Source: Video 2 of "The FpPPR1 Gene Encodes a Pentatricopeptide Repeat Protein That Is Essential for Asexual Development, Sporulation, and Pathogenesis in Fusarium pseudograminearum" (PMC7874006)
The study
The authors delete FpPPR1, which encodes a pentatricopeptide repeat protein, put it back as a GFP fusion, and examine growth, spores, infection, gene expression and where the protein sits in the cell.

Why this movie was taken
It most likely belongs to the localisation experiment. The deletion mutant carries FpPpr1-GFP (GFP at the C-terminus, native promoter; green) and is stained with Mito-Tracker Red CMXRos (red, mitochondria; for spores, 200 nM for 10 min). Yellow means green and red overlap. Imaged on a Nikon Eclipse Ti-S fluorescence microscope. Single merged panel; whether the cell is a spore or a hypha is not stated. Scale bar 5 µm. Twelve frames, no clock; whether they are time points or focal planes is not stated.

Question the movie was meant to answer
Where is the green signal inside the cell, and how does its distribution compare with the red signal?

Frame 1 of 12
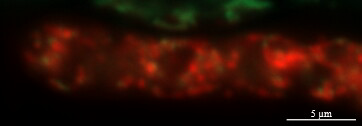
FpPpr1 belongs to the pentatricopeptide repeat family, whose members in other fungi and plants are mostly encoded in the nucleus, made in the cytosol, and imported into mitochondria, where they bind RNA and support its processing, stability or translation; all 14 typical yeast members act in mitochondrial gene expression (PMC7430664). A C-terminal GFP leaves any N-terminal import signal free, and the native promoter should keep the protein near its normal, probably modest, level. MitoTracker CMXRos enters mitochondria driven by their membrane potential, so it tests whether FpPpr1-GFP sits in energised mitochondria.

The main cell is about 5 µm wide with a rounded end, which fits either a macroconidium or a hyphal tip. Its mitochondria take up the dye strongly, so they were probably polarised when stained. They appear as granules and clumps packed around dark, rounded regions that are probably vacuoles, lipid bodies or nuclei. FpPpr1-GFP is much fainter but broadly follows them: its strongest patches lie on or beside mitochondria near the rounded end, around the central compartment and along the cell edge. Even the brightest mitochondrial cluster carries about 1.7 times the cell's median GFP-channel signal, although the dye drowns it in the merge. GFP and dye peaks still differ, so the match is broad rather than exact, and blur would exaggerate it.

The neighbouring cell shows GFP-channel signal along curled strands, and weak MitoTracker follows the same strands. That suggests tubular mitochondria with poor dye uptake or low membrane potential, though broad autofluorescence remains possible.

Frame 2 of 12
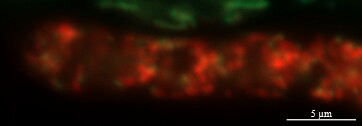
The cell keeps its outline and main dark compartments while its mitochondria appear in a new arrangement around them. Mitochondria now ring the central dark compartment more clearly and join into short chains beside it. Those at the rounded end look gathered into one bright cluster, and others now occupy the cell edge farther back. Transport along the cytoskeleton or cytoplasmic flow could do this, but a new focal plane through a still network would look much the same.

FpPpr1-GFP remains in faint patches among the mitochondria. One patch stays on the same mitochondrial cluster at the lower edge in both frames, which supports a real association there, and a GFP patch near the rounded end moves by only about 0.2 µm. Others still lie beside strong MitoTracker signal. If the channels were captured one after the other, moving mitochondria could separate true partners.

In the neighbouring cell, the curled strand persists in nearly the same place with weak MitoTracker still along it, which again favours poorly stained tubular mitochondria without excluding autofluorescence.

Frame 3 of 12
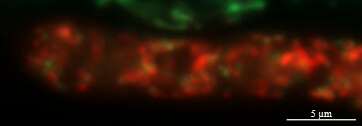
The mitochondria again appear rearranged inside a cell whose outline and dark compartments stay put. The brightest group, away from the rounded end, now forms a lumpy band arching over the neighbouring dark compartment, while mitochondria at the lower edge beneath it hardly change. Such uneven change would fit local transport or flow around fixed large compartments, with some mitochondria tethered or confined. The curled strand in the neighbouring cell also keeps its place and stays about as sharp, which slightly favours movement over refocusing without settling it.

FpPpr1-GFP still marks the lower-edge mitochondria, now for a third frame, and overlaps MitoTracker along parts of the ring around the central compartment, including its upper border. This strengthens the case for some mitochondrial association. The GFP patch near the rounded end, present from the start, now lies among mitochondria with weaker MitoTracker signal. The brightest region again carries about twice the cell's median GFP-channel signal, mostly hidden in the merge, so FpPpr1 is not excluded from the best-stained mitochondria. Its amount relative to dye still varies between mitochondria.

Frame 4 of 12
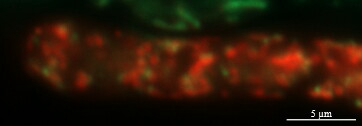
The mitochondria shift again. The arched band contracts into a compact cluster as its far arm fades, and the mitochondria at the lower edge beneath it stay put for a fourth frame. Granules now appear where part of the central dark compartment was, leaving a narrower, slanted gap, so that compartment is not as fixed as I said earlier. Mitochondria may have slid over or around a deformable vacuole, or focus may now lie on its surface.

FpPpr1-GFP becomes visible at the end of the compact cluster. GFP was already there under stronger dye in the last frame; MitoTracker has fallen by about a fifth at that site, so the protein probably did not move in. On the lower-edge mitochondria, GFP sharpens into a spot at one end, beside rather than across the strongest dye. This fits FpPpr1 concentrating in parts of mitochondria, as the human RNA-processing factor GRSF1 does in matrix RNA granules (PMC3593211), but channel delay could also offset the signals.

In the neighbouring cell, the curled strand now reads as short, straighter rods. That favours tubular organelles over diffuse autofluorescence, but weakens my earlier use of its stability as evidence against refocusing.

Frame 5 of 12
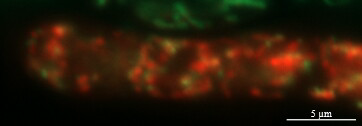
The mitochondria rearrange again around compartments that probably persisted throughout. The central dark compartment is broad once more, with a clear ring of mitochondria, so its narrowing in the last frame was more likely mitochondria crossing in front of it, or a focus change, than a lasting change of shape. Near the rounded end, mitochondria now line the border of another clear region, as if a vacuole or nucleus confines them to thin cytoplasm.

At the end of the compact cluster, MitoTracker signal withdraws while FpPpr1-GFP stays almost in place as a separate spot. That weakens the overlap I described there: the two may only have been superimposed, or the GFP may mark a poorly stained mitochondrion. On the steady lower-edge mitochondria, GFP no longer peaks mainly at one end but extends along most of the dyed length, so its concentration there was temporary. Because the signals match well there while separating at the cluster, a simple shift between channels cannot explain the separation.

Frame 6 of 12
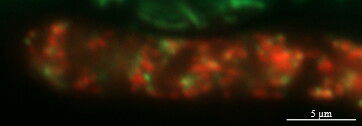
The mitochondria regroup again, and FpPpr1-GFP changes its relation to them. The brightest mitochondria gather from an elongated band into a rounder clump, and one mitochondrion becomes distinct across the neighbouring dark compartment. The lone GFP spot beside the clump is gone; about 0.7 µm away, another GFP spot overlaps MitoTracker along that border. Protein and mitochondrion may have moved back together, or different organelles may have come into focus. A GFP spot beneath the clump, faint before, is now clear and still sits beside a dimmer mitochondrion.

Beside the central compartment, on the side toward the rounded end, GFP condenses into a sharp spot next to, rather than on, the strongest dye. On the steady lower-edge mitochondria, GFP resolves into two lobes that both overlap the dye, strengthening the association there. GFP patches at the upper and lower borders of the central compartment persist on MitoTracker-positive material while neighbouring mitochondria rearrange, so some FpPpr1 may sit in less mobile mitochondria.

In the neighbouring cell, a straight rod and a smooth arc replace the tangled strands, again favouring tubular organelles, possibly bent around a vacuole.

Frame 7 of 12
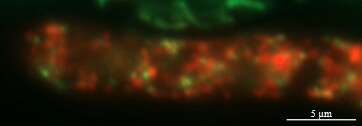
The mitochondria redistribute between the central compartment and the bright clump, leaving a hazy, mitochondria-poor area bordered by separate granules. A short arched mitochondrion there now appears as two spots; it could have divided, but its middle may simply have left focus. The clump stays put while MitoTracker strengthens beneath it, and the single mitochondrion across the neighbouring dark compartment gives way to a looser group. The lower-edge mitochondria, still overlapped by FpPpr1-GFP, again barely move. This mix of steady and changing sites fits local transport or flow somewhat better than a uniform focus change.

FpPpr1-GFP persists at several sites around the central compartment, where MitoTracker is also above the cell's average, especially at its upper and lower borders. These sites are therefore best read as steady, stained mitochondria. GFP also sharpens at the lower border of the rounded end, where MitoTracker is weaker; that site could be a weakly stained mitochondrion, another compartment or autofluorescence. Beneath the clump, the GFP spot fades, so its clarity in the last frame was transient.

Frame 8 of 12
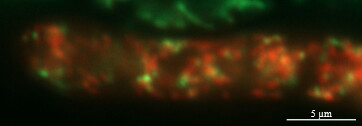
The mitochondria rearrange again while several FpPpr1-GFP sites hold their positions. The bright clump opens into a looser cluster of separate granules. A narrow mitochondria-poor gap now separates it more clearly from the mitochondria around the central compartment. This gap spans most of the cell's width and could mark a septum, but a vacuole or sparse cytoplasm would look similar without a wall stain. Deeper in the cell, an isolated bright mitochondrion gives way to a band bordering a clear area, so transport or a new focal plane remains possible.

FpPpr1-GFP stays in place on both sides of the central compartment and brightens where it meets MitoTracker-positive granules; a further overlapping patch appears nearby. The patch at the compartment's upper border also overlaps dye. On the steady lower-edge mitochondria, GFP overlaps MitoTracker at both ends, although the dye is stronger at one of them. These repeated contacts support mitochondrial association with an uneven ratio of protein to dye. GFP at the rounded end still lies mostly beside the dye, so a weakly stained mitochondrion or another location remains possible there.

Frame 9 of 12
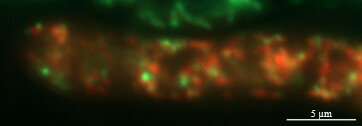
The mitochondria regroup once more while the FpPpr1-GFP sites largely hold. In the bright clump, separate granules give way to one strong core with arms, one reaching toward a GFP spot that barely moves. Farther from the rounded end, mitochondria now form a strand across the cell beside a clear area, probably lying in thin cytoplasm next to a vacuole. The gap I suggested might be a septum is now broader and hazier, which makes a thin, fixed wall less likely there.

Beside the central compartment, FpPpr1-GFP tightens into a bright, round spot with MitoTracker mainly next to it, so the strong overlap seen there last time was not stable. A similar compact spot at the rounded end also has little dye. These could be GFP-rich, weakly stained mitochondria or a separate granule; sharper focus may contribute. On the steady lower-edge mitochondria, GFP still partly overlaps the dye, so partial association remains the best reading.

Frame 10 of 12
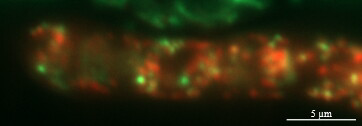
The mitochondria regroup again, and FpPpr1-GFP sites shift independently. The bright spot beside the central compartment and the one at the rounded end each move by roughly 0.4 µm, in different directions, while a third at the lower border of the same compartment stays put. Whole-cell drift cannot explain this; local transport or jostling could, though a new focal plane might reveal neighbouring spots. The bright moving spot looks dye-poor in the merge only because its GFP is so strong: MitoTracker there is well above the cell's average. MitoTracker has instead faded at the stationary spot and at the GFP patch on the compartment's upper border, both well stained earlier. Mitochondria may have left those GFP sites or lost dye, by depolarisation or bleaching.

Farther from the rounded end, the mitochondrial strand breaks into separate granules. Fission is possible, but its connecting parts may have moved or left focus. The bright clump loses the arm that reached a GFP spot, yet that spot stays on a dyed granule, suggesting that GFP belongs to a separate mitochondrion. On the steady lower-edge mitochondria, GFP still overlaps dye, and another overlapping spot deeper in the cell brightens.

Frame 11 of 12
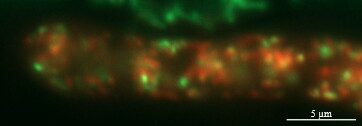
The mitochondria loosen their grouping again, and the brightest FpPpr1-GFP site meets them more closely. The spot beside the central compartment lies about 0.3 µm nearer the adjacent mitochondria, is elongated, and overlaps a stronger MitoTracker signal than in the last frame. It probably belongs to or touches a stained mitochondrion, though superimposition is possible and an earlier overlap here did not last. The spot across the same compartment hardly moves and stays dye-poor; the one at the rounded end shifts slightly outward, with dye only near the cell's average. These unequal shifts again argue against whole-cell drift, but not refocusing.

The compact clump separates into lobes. GFP in its core is easier to see in the merge, but its share relative to the rest of the cell has not risen, so nothing here shows protein entering those mitochondria. The GFP spot beside the clump keeps its dye overlap while the clump changes, supporting its assignment to a separate mitochondrion. The steady lower-edge mitochondria also retain overlap. FpPpr1 therefore still appears associated with mitochondria, unevenly, while the remaining dye-poor sites are unidentified.

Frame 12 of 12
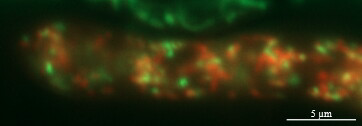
FpPpr1-GFP again changes its local arrangement more than its overall pattern. At the upper border of the central compartment, two neighbouring dye-poor patches merge, and the inner one extends about 0.4 µm farther inward as an arm roughly 1 µm long, where dye is weak. That shape suits a weakly stained mitochondrion better than a small granule, though neighbouring spots could blur together. The spot at the lower border stays put and dye-poor. The one that met mitochondria last time loses its bright peak but still overlaps strong MitoTracker, which modestly supports a mitochondrial identity. At the rounded end, the GFP spot appears about 0.8 µm farther inward, beside a mitochondrial band; it may have been transported, or a different spot may be in focus.

Several small GFP patches are now distinct within the bright mitochondrial clump, without a rise in its share of the cell's GFP. On the lower-edge mitochondria, GFP persists as two patches but matches the dye less closely than before. Across the movie, FpPpr1 is best read as punctate and largely associated with mitochondria, with a few dye-poor sites unresolved. Without frame intervals or raw channels, neither motion nor the degree of overlap can be measured securely.

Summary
FpPpr1 belongs to a family whose members in other organisms mostly enter mitochondria and help process or stabilise RNA. Here, mitochondria accumulated MitoTracker and packed the thin cytoplasm around dark compartments, probably vacuoles, lipid bodies or nuclei. There is no clock, so times are frame numbers.

In frame 1, dye dominates the merge, but FpPpr1-GFP already broadly follows it. The mitochondria then repeatedly regroup: a band becomes a compact cluster (frame 4), then a rounder clump (frames 6-7), which loosens in frames 8 and 11. Mitochondria at the lower edge barely move and keep GFP throughout. Several GFP sites persist from the first frames to the last. One beside the central compartment condenses in frame 6, is brightest in frames 9-10, and weakens by frame 12. At the upper and lower borders of that compartment, GFP stays while MitoTracker fades after frame 8.

The GFP channel brightens about threefold while displayed MitoTracker hardly changes. Much of the GFP rise is probably display scaling, because cell-free background rises too; it is not evidence of more protein. Local GFP contrast rises more in the main cell than in its neighbour, for unknown reasons. Cell width and dark compartments stay nearly constant, and another movie in the set shows almost fixed structures while GFP fades steadily, which suggests time series. Local transport is therefore likely, not proven.

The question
The movie answers in part. FpPpr1-GFP is punctate, and its distribution broadly follows MitoTracker: correlation across the cell stays between 0.71 and 0.78, and the fine-scale match disappears when one channel is displaced by about 1.5 µm. Blur inflates the broad correlation. Overlap does not increase; the bright clump carries 1.6-1.9 times the cell's median GFP-channel signal throughout, although strong dye hides this early in the merge. The best local evidence is the lower-edge mitochondria, especially frames 5-11. Complete colocalisation is not shown: GFP and dye peaks often differ, and a few sites have little dye, notably at the rounded end (frames 8-9) and the borders of the central compartment (frames 10-12). They may be weakly stained mitochondria, another compartment or autofluorescence. Raw channels, untagged and single-stain controls, and known intervals are needed.

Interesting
1. Two persistent GFP sites bordering the central compartment were well stained in frames 5-7 but had much less MitoTracker by frames 10-12. Mitochondria could have left stationary GFP granules, or FpPpr1-rich mitochondria could have lost potential or dye. Confidence is moderate to high in the pattern, low in its cause. Test with a potential-independent matrix marker, RNA-granule labelling and an untagged strain.

2. The neighbouring cell contains rod-like or curved GFP-channel structures with weak MitoTracker along the same paths, whereas the main cell's mitochondria look granular. Weakly stained tubular mitochondria are likely; staining or light might have fragmented the main cell's mitochondria. In Aspergillus hyphae, oxidative stress fragments the tubular network (PMC5960683), and light with this dye depolarises mitochondria in human cells (PMC6009383). Confidence is moderate for the contrast, low for its cause. Compare matrix-marked cells before and after staining, across light doses.

3. Some mitochondria stay at the lower edge while others rearrange, suggesting tethering or confinement. Confidence is low to moderate because focus may change. Test with timed three-dimensional imaging, with and without actin or microtubule inhibitors.

